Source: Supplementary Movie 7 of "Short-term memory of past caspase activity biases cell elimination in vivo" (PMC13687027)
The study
The authors film the Drosophila pupal notum (a single-layer epithelium of the back of the thorax) live, to ask how effector caspase activity relates to whether a cell dies. Dying cells leave the sheet by extrusion towards the basal side.

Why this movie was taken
It shows the caspase sensor in a notum where the pro-apoptotic gene hid is depleted by RNAi (UAS-hid dsRNA, pnr-Gal4 driver), for comparison with a control notum filmed separately. Left panel: E-cad::mKate, marking cell contours at the apical junctions (grey). Middle: GC3Ai, a GFP-based effector caspase sensor driven by pnr-Gal4 (grey); activated sensor is stable, so its intensity reflects cumulative activity. Right: merge, E-cad magenta, GC3Ai green. Images are local z-projections. Anterior is left, posterior right. Filming starts about 16 h after pupa formation; the printed clock (hr:min) runs from 00:00 to 16:50, about 5 min per frame. Scale bar 50 µm.

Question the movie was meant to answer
When hid is depleted, what is the level and spatial distribution of the caspase sensor signal across the notum over time?

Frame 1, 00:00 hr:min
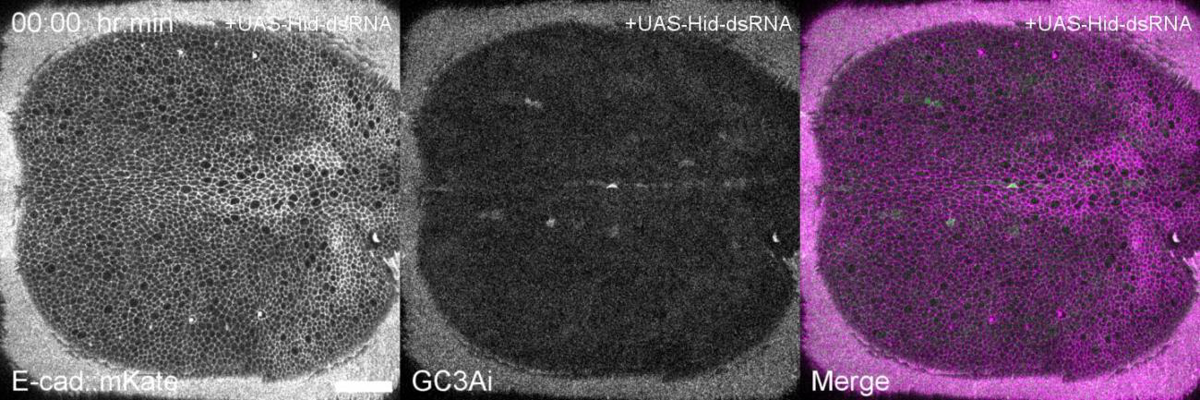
The pupal notum is a single sheet of epithelial cells joined at their apices by E-cadherin belts, here outlined by E-cad::mKate. The tissue grows by division and loses cells by extruding them basally. In fly cells generally, Hid blocks the inhibitor DIAP1, freeing the initiator caspase Dronc to activate the effectors Drice and Dcp-1. Effector cleavage makes GC3Ai fluorescent, and because the activated sensor persists, its brightness records accumulated activity rather than activity at that instant. With hid knocked down in the pnr domain, the movie asks how much effector activation remains, and where.

At the start the sheet is continuous and its junctions are intact. Many enlarged, rounded apices, most conspicuous beside the posterior midline, are probably cells in mitosis, so the tissue seems to be proliferating. Midline cells are narrower and stretched along the anterior-posterior axis. Most cells have little GC3Ai signal above background. The exceptions are a faint row along the midline containing one strongly positive cell, plus a few scattered weak cells or small groups. Some caspase activity has therefore already occurred despite the RNAi, perhaps through residual Hid or other pro-apoptotic genes such as reaper or grim. A single frame cannot show whether these cells will die.

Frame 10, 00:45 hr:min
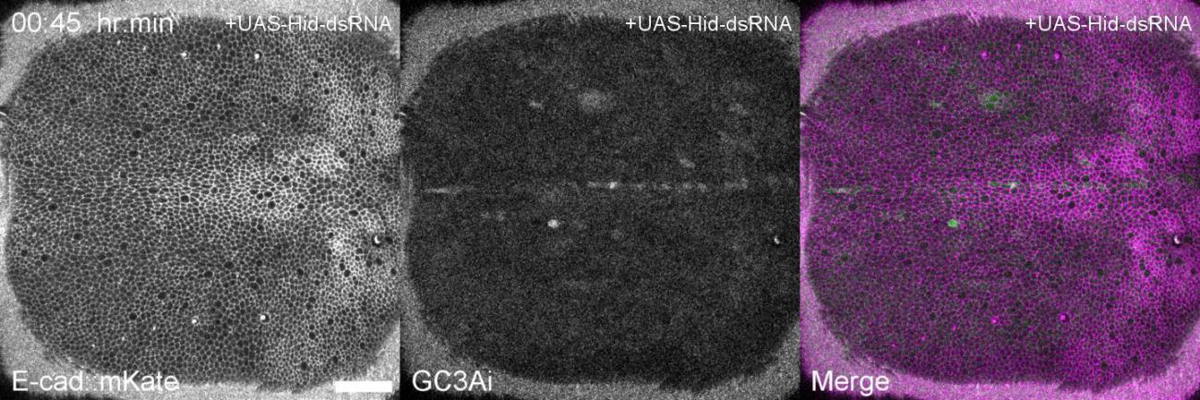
Effector activation stays sparse and follows a pattern: the row of midline cells now carries a more continuous GC3Ai signal, including a clearer stretch near the anterior end, while most of the sheet stays near background. Because activated sensor persists, this gradual brightening fits slow, low-level accumulation in cells that remain in the epithelium.

The strongly positive midline cell is being extruded. Its apex narrows from the first frames and by 00:40–00:45 its junctions have drawn together into an E-cad-bright node, with the GC3Ai body still lying under it. High effector activity and apical constriction therefore coincide in this cell despite hid RNAi. A second positive cell, beside the midline, does the opposite: its apex widens and its signal spreads with it, so a brighter patch need not mean more caspase activity.

A diffuse lateral patch, broader than one cell, comes up at about 00:30. It has no matching change in the junctions above it and could be signal from beneath the epithelium.

The rounded apices turn over within minutes, with new ones appearing elsewhere, supporting the earlier reading of mitosis. Fewer are present now, especially anteriorly, so this burst of division seems to be easing. The junctional network stays continuous.

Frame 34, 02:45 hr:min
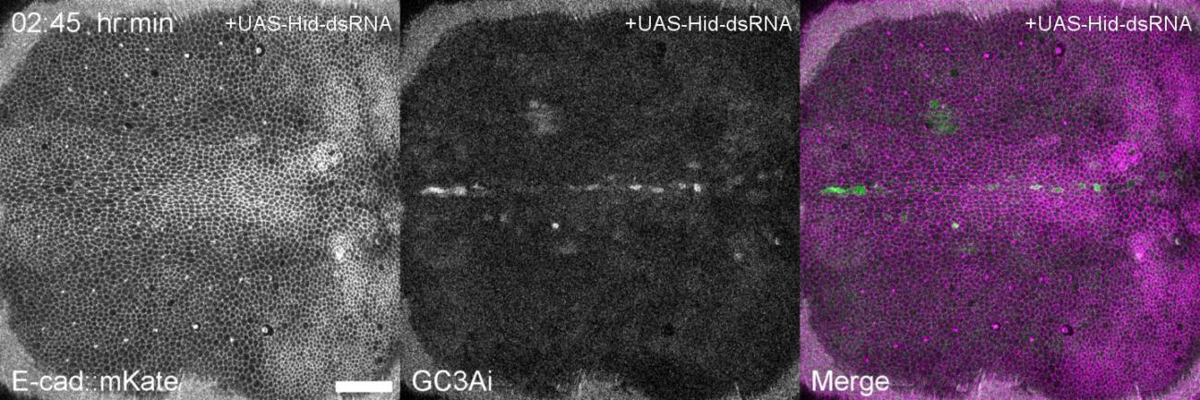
Cells with similar caspase signal now take different paths: one is lost while another divides. The strongly positive midline cell, already pinched at its apex, leaves a rounded GC3Ai body under re-formed neighbouring apices from about 01:05, and this body is gone by about 02:05. That is basal extrusion with the sheet sealing above it. The bright cell beside the midline instead rounds up at 00:50–01:00 and divides at about 01:05. Its daughters keep the sensor through 02:45 and sit side by side with small, E-cad-rich apices. Effector activity was thus not enough to stop mitosis or cause prompt death.

Midline cells keep accumulating signal despite hid depletion. GC3Ai brightens steadily in the anterior stretch, which thickens into a contiguous block, and in separate posterior cells, while the stretch between stays weak. Most lateral cells stay near background. Residual Hid or another pro-apoptotic input probably drives this local activation.

The lateral patch fades, reappears, changes shape and shifts, so it is more likely a mobile cell or tissue beneath the epithelium than activated epithelial cells.

Posterior mitotic rounding largely subsides. Small E-cad-rich apices become more numerous in spaced rows, probably sensory bristle lineages.

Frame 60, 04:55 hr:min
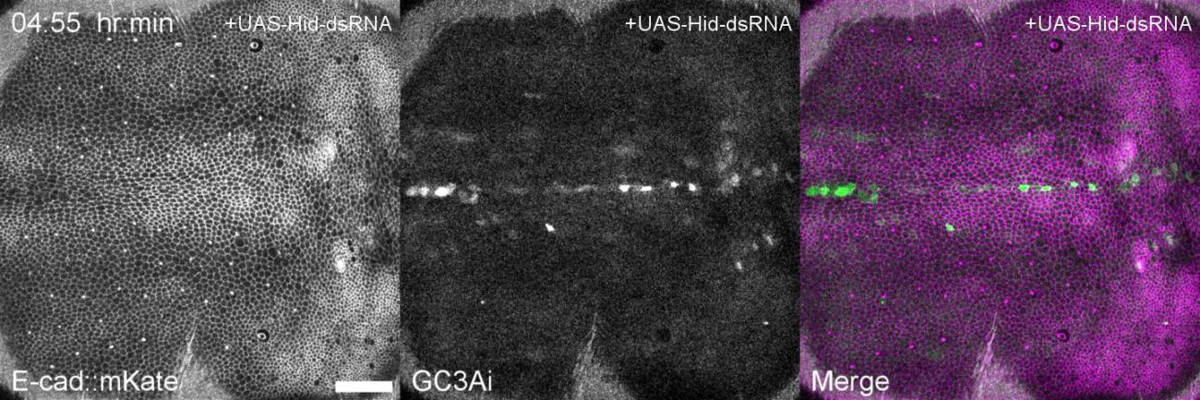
Effector activation intensifies in the same midline territory instead of spreading through the notum, and the positive cells there are still dividing. The anterior block stays a thin, moderate streak until about 03:30, then brightens as cells in it round up. One bright cell rounds from about 04:00, opens a wide apex and splits at 04:35–04:40 into two dimmer bodies; another rounds around 03:45–03:55 and probably divides too. Rounding raises a cell's projected signal and division lowers it again, so part of the rise reflects cell shape, on top of real accumulation. Posterior midline cells brighten more gradually and persist as separate spots, with weak signal between. Midline cells therefore probably share a local pro-apoptotic bias that hid knockdown does not abolish.

A second domain emerges gradually: scattered cells near the posterior end, on both sides of the midline, become GC3Ai-positive. Lateral epithelium remains near background, while diffuse patches continue to come and go, supporting a source beneath the sheet.

The two daughters beside the midline keep small apices and grow brighter without being lost. Rounded apices also recur posteriorly around 03:05 and 04:35, so division has not ended.

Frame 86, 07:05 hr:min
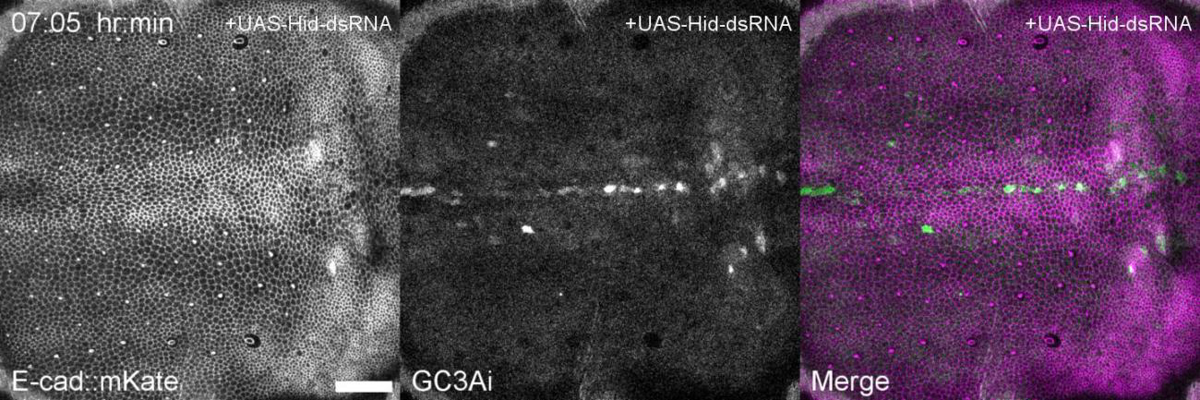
Strongly caspase-positive midline cells are dividing. The first bright posterior cell rounds from about 05:30, opens a wide apex and splits at about 06:00; its posterior neighbour rounds as the first divides and splits at about 06:40. The daughters keep the stable sensor, so a cell can carry substantial past effector activity through mitosis and pass it on. Rounding and brightening here mean division, not approaching death.

Most of the posterior row stays strongly positive for over two hours. Only the small cell behind the second pair begins to weaken, its apex already pinched to an E-cad-rich spot by about 06:30, fitting early extrusion.

Anteriorly, the positive block is brightest until about 05:15, then halves by about 06:05 as its rounded bodies flatten. The rest drifts anteriorly out of the field. With a stable sensor, flattening after rounding, loss from the junctional plane and drift are all possible; no junctional closure is clear there. Weaker cells just behind persist on both sides of the midline.

The daughters beside the midline also persist and their apices widen, so their earlier pinched state did not lead to loss. The posterior paired groups remain active, while most lateral cells stay near background.

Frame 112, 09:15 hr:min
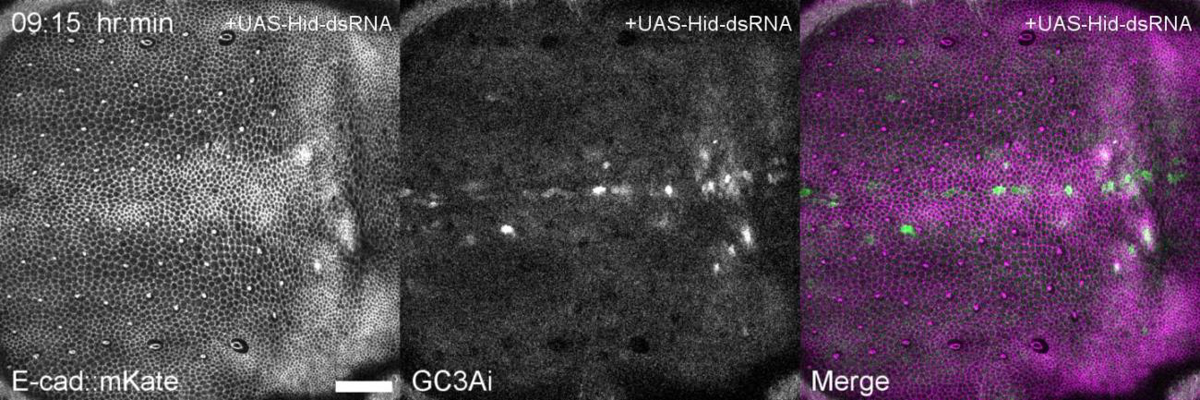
Some posterior midline cells are now extruded while their neighbours stay, so the row thins without the territory going silent. The small cell with a pinched apex loses its GC3Ai by about 07:35. In the second pair of daughters, one body stays bright until an E-cad-rich node forms over it at about 08:00, then drops out by about 08:40, leaving only weak signal. Junctions closing before the sensor disappears favour extrusion over caspases switching off. The first pair, a bright cell farther back and the pair beside the midline stay strongly positive throughout, so cells with high accumulated activity differ widely in how long they persist.

The anterior streak weakens as it drifts toward the field edge, so its cells' fate cannot be followed. One small new focus appears lateral to the posterior row around 08:45–08:55, over a pinched, E-cad-rich apex, but there is no general spread through the lateral epithelium.

The posterior paired groups persist beside a deepening fold. Some foci are cell-sized and bright in GC3Ai alone, fitting real activation; others coincide with broad E-cad-bright patches, where stacked tissue or autofluorescence may contribute.

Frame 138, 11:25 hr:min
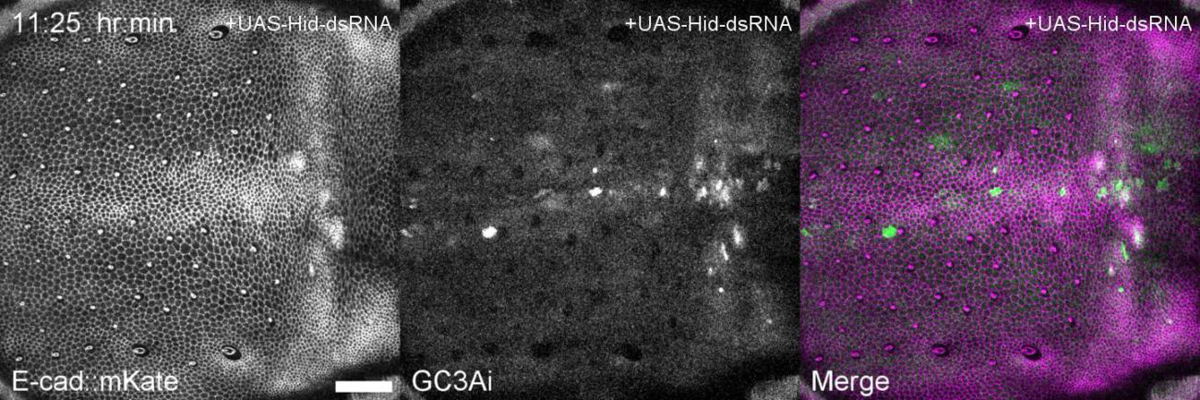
The midline is sorting into a few long-lived, strongly caspase-positive cells while its weaker cells lose their signal. The bright posterior patches keep high GC3Ai throughout. The first still covers two adjacent open apices, as expected for the daughters of the earlier division, so these siblings have stayed in the sheet for over five hours with the sensor on. The patch beside the midline likewise spans several open apices and is somewhat larger at 11:25, through apical widening rather than constriction. These cells have tolerated substantial accumulated effector activity.

The weak signal just behind the first bright pair instead fades gradually, nearly reaching background by 11:25, and the faint streak ahead shortens. Slow sinking below the projected plane is plausible, but gradual sensor turnover cannot be excluded. The small focus lateral to the row persists as a compact point over a pinched, E-cad-rich apex, so a constricted cell is more likely than a fragment.

Lateral epithelium gains no lasting activation. Diffuse patches appear and vanish within tens of minutes, consistent with mobile cells beneath it, probably hemocytes. Posterior clusters by the fold persist. The junctional network stays continuous, with no obvious mitotic rounding.

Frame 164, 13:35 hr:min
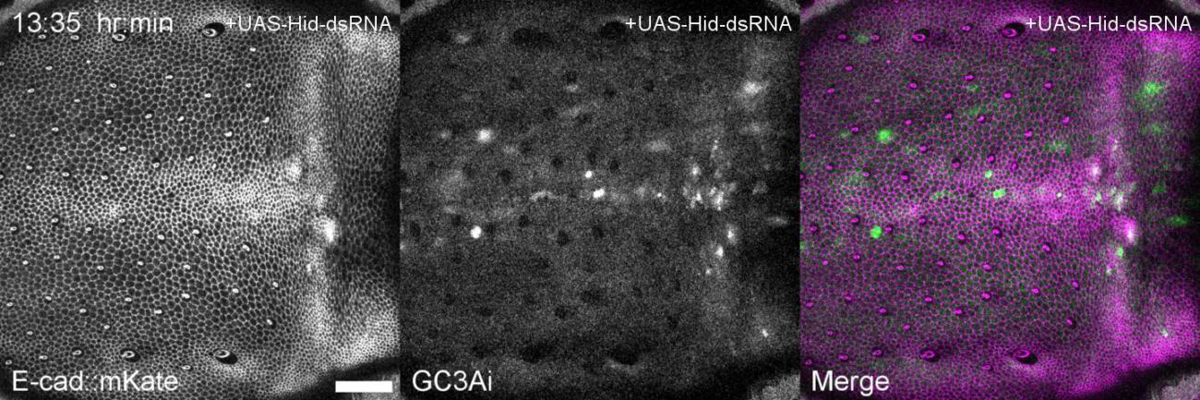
Caspase-positive cells again divide into those that stay and one that appears to leave. The patch beside the midline keeps its brightness and nearly its full size, and open apices with ordinary junctions lie within it, so these cells are being retained in the sheet, not constricting. The anterior posterior-midline pair also persists. The single bright cell farther back dwindles instead: a very small apex at its centre closes into an E-cad-rich node by about 13:35 with the sensor still bright below, which fits extrusion under way.

The compact focus lateral to the row strengthens and peaks around 12:30–13:10. Its earlier pinched apex gives way to ordinary-sized apices above the signal; either the cell has reopened or a rounded body now lies beneath its neighbours. The faint winding streak ahead remains weak.

A brighter anterior-lateral focus appears by about 13:00 and shifts some 10 µm in half an hour relative to nearby bristle sites, so it is probably a hemocyte beneath the sheet.

The sensory bristle sites stand out increasingly as GC3Ai-poor discs because the surrounding sheet's faint baseline creeps up while the discs stay flat. Slow build-up of sensor in ordinary epithelial cells, with little in bristle cells, would explain this.

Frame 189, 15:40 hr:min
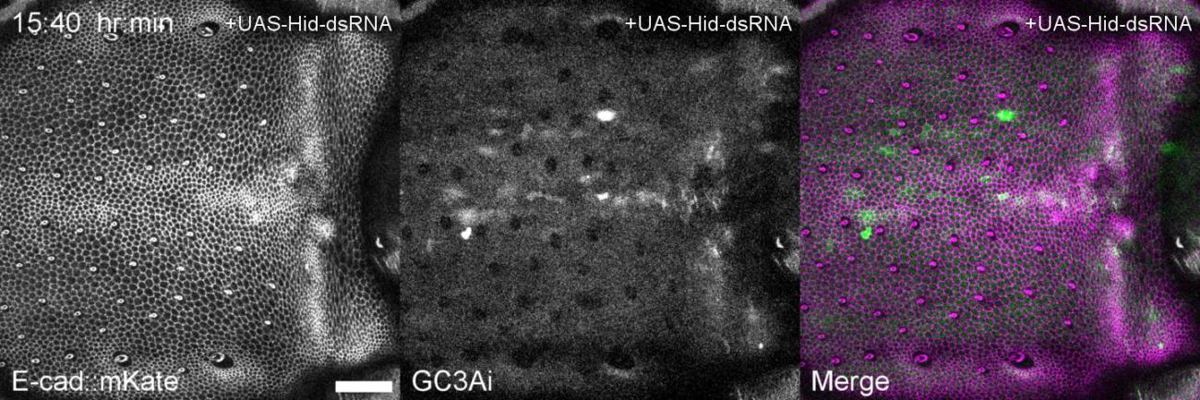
The midline territory keeps its accumulated caspase signal while one more cell is lost from it. The cell farther back, whose junctions had closed, fades as a compact spot by about 15:00, completing what looks like an extrusion. Between the bright posterior pair and the fold lies a weak, irregular GC3Ai row. It was already faintly present and brightens only modestly after 13:55, as the sheet's baseline also creeps up, so slow accumulation is possible but a new wave of activation is not shown. Denser packing in this E-cad-rich strip may contribute.

The bright pair persists. The patch beside the midline narrows slightly and looks two-lobed because it spans adjacent open apices, so it is not a fragmenting body. The compact focus lateral to the row dims until about 14:50 but is still well above background at 15:40.

The anterior-lateral patch dims, reappears farther laterally and is last seen around 14:50, supporting a hemocyte. Another strong patch moves tens of micrometres laterally and posteriorly between 14:40 and 15:40 while the bristle sites barely shift, so it is probably a migrating cell below the sheet.

The posterior clusters dim as the posterior edge drops out of the projection, so folding, rather than falling caspase activity, probably explains their decline.

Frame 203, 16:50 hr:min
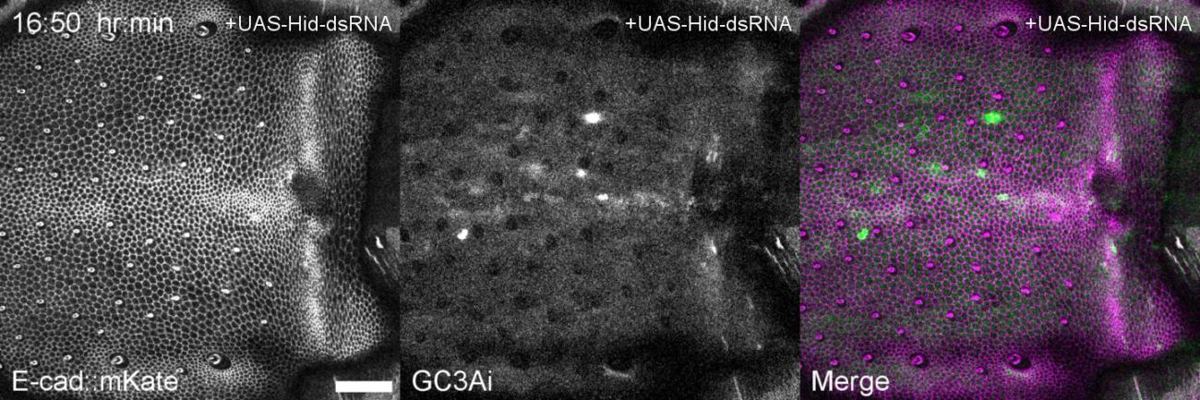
Effector caspase activity stays sparse and concentrated near the midline to the end. The compact focus lateral to the posterior row, dimmer but still present at 15:40, brightens again by about 15:55 and persists. Such fluctuation under a stable sensor suggests changes in depth or shape as much as fresh activation, and the signal now lies among ordinary open apices.

The bright midline pair and the patch beside the midline both persist, each still spanning at least two open apices. Their lineages have carried the sensor since before they divided in this movie, so effector activity has been compatible with both mitosis and hours of survival.

The strong lateral patch slows, shifting only about 10 µm anteriorly; a paused migratory cell below the sheet remains likely. Behind the bright pair, the weak row persists but ends at a deepening pit in the fold, where tissue drops out of projection.

Most lateral epithelium ends without strongly positive cells, apart from its slightly raised, even baseline. Residual Hid or other death inputs probably sustain the midline pattern. This animal alone cannot show how far knockdown lowered activity.

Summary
In the notum, dying cells leave a growing, E-cadherin-joined sheet basally. In fly cells generally, Hid releases caspases from DIAP1; in the notum, hid depletion is known to remove most extrusion (PMC9233712). Here effector activation remained sparse and mainly midline. At 00:00 the sheet contained many mitotic cells and a faint midline row with one strongly GC3Ai-positive cell. That cell's junctions closed by 00:45 and its body vanished by 02:05: an extrusion. A positive cell beside the midline instead divided at about 01:05. An anterior block built up, with at least one positive cell dividing around 04:35, then dimmed and drifted out of the field. Two strongly positive posterior midline cells divided at about 06:00 and 06:40. Other positive cells were lost after their apices pinched shut, by about 07:35, 08:40 and 15:00. The first posterior pair and the descendants beside the midline stayed in the sheet to 16:50. The sheet remained continuous while the posterior fold deepened.

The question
Activity is low in most cells and strong in a few, mostly along the midline: a faint row (00:00), anterior and posterior stretches (02:45–04:55), then a few persistent cells and a weak posterior row (09:15–16:50). A smaller set of cells lies by the posterior fold, where some signal overlaps folded E-cad-bright tissue. Lateral epithelium shows no lasting strong cells, only a slow, even baseline rise; mobile patches probably lie below it. In the separately filmed control, GC3Ai is already bright at 00:00 along a broad midline and in anterior patches, and later fills a dense posterior band. Its clearly positive area is about 7–14% of the field, against about 0.1–1.3% here, roughly eight- to fifteenfold less from 02:45 on. Display settings may differ and this is one animal each, but hid depletion evidently removes most activation and leaves traces mainly in territories that are also active in the control. Some activity and extrusion remain.

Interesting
First, caspase-positive cells divide and survive. The patch beside the midline descends from a positive cell that divided at 01:05, and one posterior pair from a cell that divided at 06:00; both end with open apices. The divisions are clear; whether caspases were still active afterward is unknown, because the sensor is stable. A fast-turnover caspase reporter with lineage tracking would tell.

Second, some pinched cells are not lost. The daughters beside the midline kept small E-cad-rich apices for hours, then widened. Abnormally small cells are known in hid-depleted notum clones (PMC9233712). Stalled and reversed extrusion is a guess; following microtubules and myosin in such cells would test it.

Third, diffuse patches move independently of bristle sites, notably at 14:40–15:40. They are probably hemocytes carrying engulfed GC3Ai or autofluorescence. I am confident of the movement, not of the engulfment; a hemocyte marker and blocked phagocytosis would test it.

Fourth, the midline bias persists. Compression lowering EGFR–ERK survival signalling, known to act upstream of hid there (PMC12992536), could combine with residual Hid, reaper or grim. Measuring knockdown and removing reaper and grim would separate these.

